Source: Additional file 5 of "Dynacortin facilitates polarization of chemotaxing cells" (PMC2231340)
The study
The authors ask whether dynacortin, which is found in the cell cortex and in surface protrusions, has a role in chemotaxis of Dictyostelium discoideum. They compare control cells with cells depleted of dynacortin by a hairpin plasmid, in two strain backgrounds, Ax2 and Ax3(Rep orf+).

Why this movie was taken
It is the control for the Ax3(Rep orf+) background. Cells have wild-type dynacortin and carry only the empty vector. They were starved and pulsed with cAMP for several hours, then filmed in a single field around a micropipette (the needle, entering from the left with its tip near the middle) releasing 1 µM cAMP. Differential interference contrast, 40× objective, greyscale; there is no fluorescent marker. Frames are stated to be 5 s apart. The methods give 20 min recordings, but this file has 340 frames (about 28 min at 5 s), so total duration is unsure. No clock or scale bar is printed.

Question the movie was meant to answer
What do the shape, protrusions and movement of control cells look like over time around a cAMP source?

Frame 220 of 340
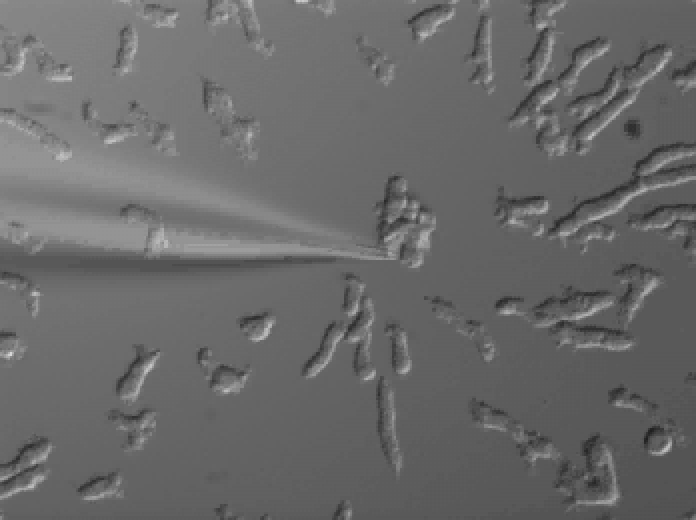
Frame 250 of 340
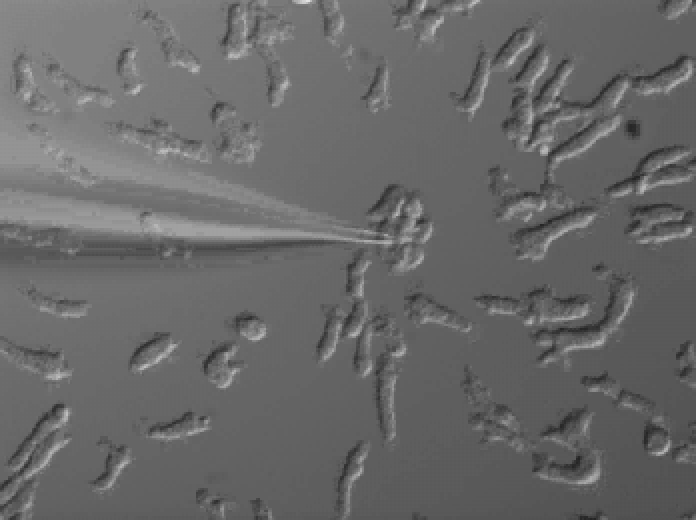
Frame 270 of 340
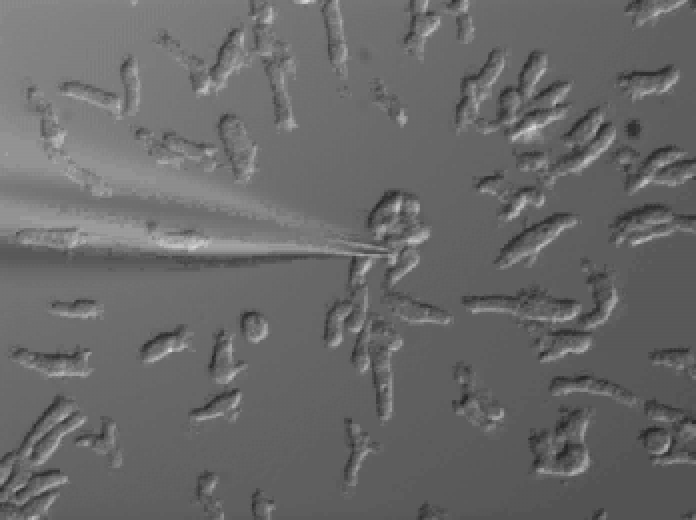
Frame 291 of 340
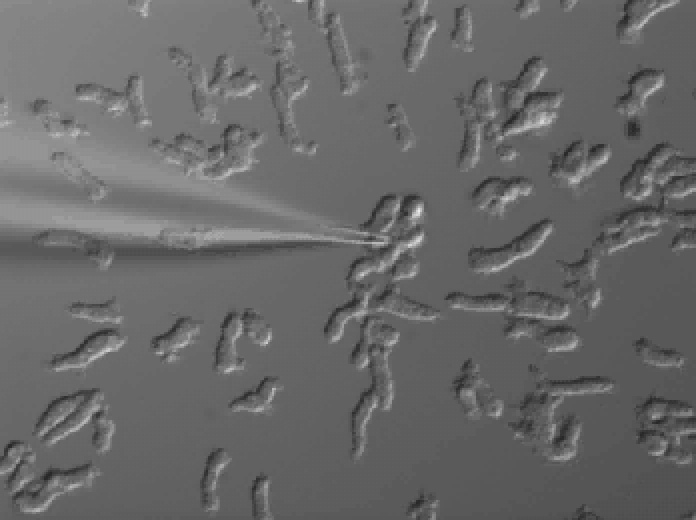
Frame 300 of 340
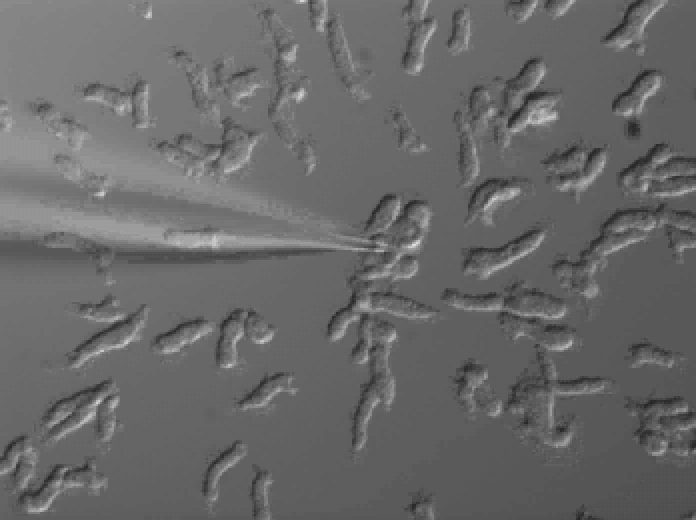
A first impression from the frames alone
Cells close into a loop, partly open, close again, then collapse into a flat clump. Seen: cells at the rear of an inward-pointing chain curl around one another by about frame 220, form a hook near 250, are ring-like again near 262-281, and become a low-relief clump by 300-310. Inference: a closed head-to-tail arrangement fits contact following or local cAMP relay overriding the needle. It arises in control cells within a few cell lengths of aligned neighbours, so the two guidance modes may coexist in one field. The sampled frames do not establish whether cells actually circulate.

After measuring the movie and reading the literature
A brief cell loop without a full turn
In one event in one movie, two neighbouring amoebae bend and touch to enclose a small gap for about a minute; while it is closed both arms advance toward the needle side, and any later turning adds up to less than about 30 degrees, so it is a passing contact rather than a circulating ring.

What is missing comes first. The tests that would show a cause (ACA-null or TgrB1-null cells, a cAMP readout, repeat Ax3 control movies) cannot be run here. The test of net circulation could be run, and it partly went against my reading.

Starved Dictyostelium cells climbing toward a cAMP needle often touch and follow one another. At the rear of one chain the first reader saw a loop that closed, opened, closed and collapsed. This is one event, and by eye two cells.

The outline is real: clean key frames show it. Around frames 200-220 the cells overlap. By 241-250 they are separate, and the lower, L-shaped cell is the 'hook'. Its front turns up and touches its neighbour, closing a small gap near 251-268. By 280 the arms stand side by side.

In a turning ring, opposite arms move in opposite directions. Here 2 of 2 arm fronts advance up, the right at 1.25 px/frame (208-255) and the left at 1.4-1.7 (242-299). Tangential flow averages -0.02 in the hook and +0.04 in the closed phase, with the left-right sign pattern that a pure shift gives; a rotation at cell speed would give +1.1 to +1.9 in every sector.

After frame 264, however, flow is weakly but significantly clockwise: +0.19, then +0.24 px/frame. It totals about 23 degrees, nowhere near a turn. The right arm's outer edge shortens mainly from below (bottom up 41 px, top down 12), and a comparison gap between other cells shows +0.28, so I infer a bent cell drawing in its rear. After about 283 the cells cannot be told apart, so a slight turn is not excluded.

Nor is the needle seen to be overridden: through frame 289 the trailing corner moves straight toward it at 0.65-0.94 px/frame, slowest at 265-289. The final clump is a merger with other cells. Its relief does fall, from 10.2 at the peak to 9.3 and 8.7, but the ring was at 9.0 at frame 241, so a collapse is not shown.

No such loop appeared in 0 of 3 other movies opened, all sparser or less polarised, so nothing follows about dynacortin.

The parts of the paper read, and Figs 2 and 3, show no loop; its detailed analysis excluded colliding cells. Streams turning into swirling clumps in an imposed cAMP gradient are already published (PMC3642071). What remains is a description of one two-cell contact; the cause of the bending is untested.

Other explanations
1. Closed head-to-tail ring that circulates: about 7%. For: ring outline; net clockwise flow 264-304 with no sector negative. Against: total about 23 degrees; right arm goes the other way until 254-264; far below the +1.1 to +1.9 of a cell-speed rotation; a comparison gap gives +0.28.
2. Local cAMP relay overriding the needle: about 5%. For: relay and swirling clumps are known (PMC3642071); slowing to 0.65 px/frame at 265-289. Against: cosine to the needle about 1 through 289.
3. Contact following or relay that bends the cells without overriding the needle: fits, and may be the cause inside the best explanation; not separable here.
4. Codec artefact: about 3% for the loop, which is in key frames; likelier for the speckled halo at 300-310.

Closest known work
Nearest: PMC3642071 (opened, passages). Wild-type cells in a linear cAMP gradient relay the signal and form streams 'unstable towards swirling clumps'; aca- cells do not. Same: streaming and clumping in an imposed gradient. Differs: linear chamber, many cells, swirling stated; here a needle, two cells and no sustained swirl. Left as new: only this single two-cell description, not a principle.
PMC7213982 (opened, passages): contact following in non-chemotactic KI cells, and tail-following noted in wild-type streams; bands, not a two-cell loop.
PMC5445419 (opened, passages): rear-localised ACA and head-to-tail streams; a mechanism for streaming, no loop.
PMC3725511 and PMC13710842 (not opened, abstracts only): mass movement and centimetre-scale clockwise spirals in non-chemotactic mutants.

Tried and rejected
Tip tracking by mask extent jumped between cells. The fit to the lower cell's leftward front failed (+0.18, contaminated by the chain ahead), so its leftward motion is by eye only. The neighbouring cell's rear could not be followed as a speed reference past 301. The first hole counter was swamped by cell interiors; the stricter one still has false hits, so no rate is given. Loop centres for flow were placed by eye. One of 16 sector readings in the 3-degree control had the wrong sign. My first statement that the clump's relief was no lower than before was too strong and is narrowed after fitted boxes.

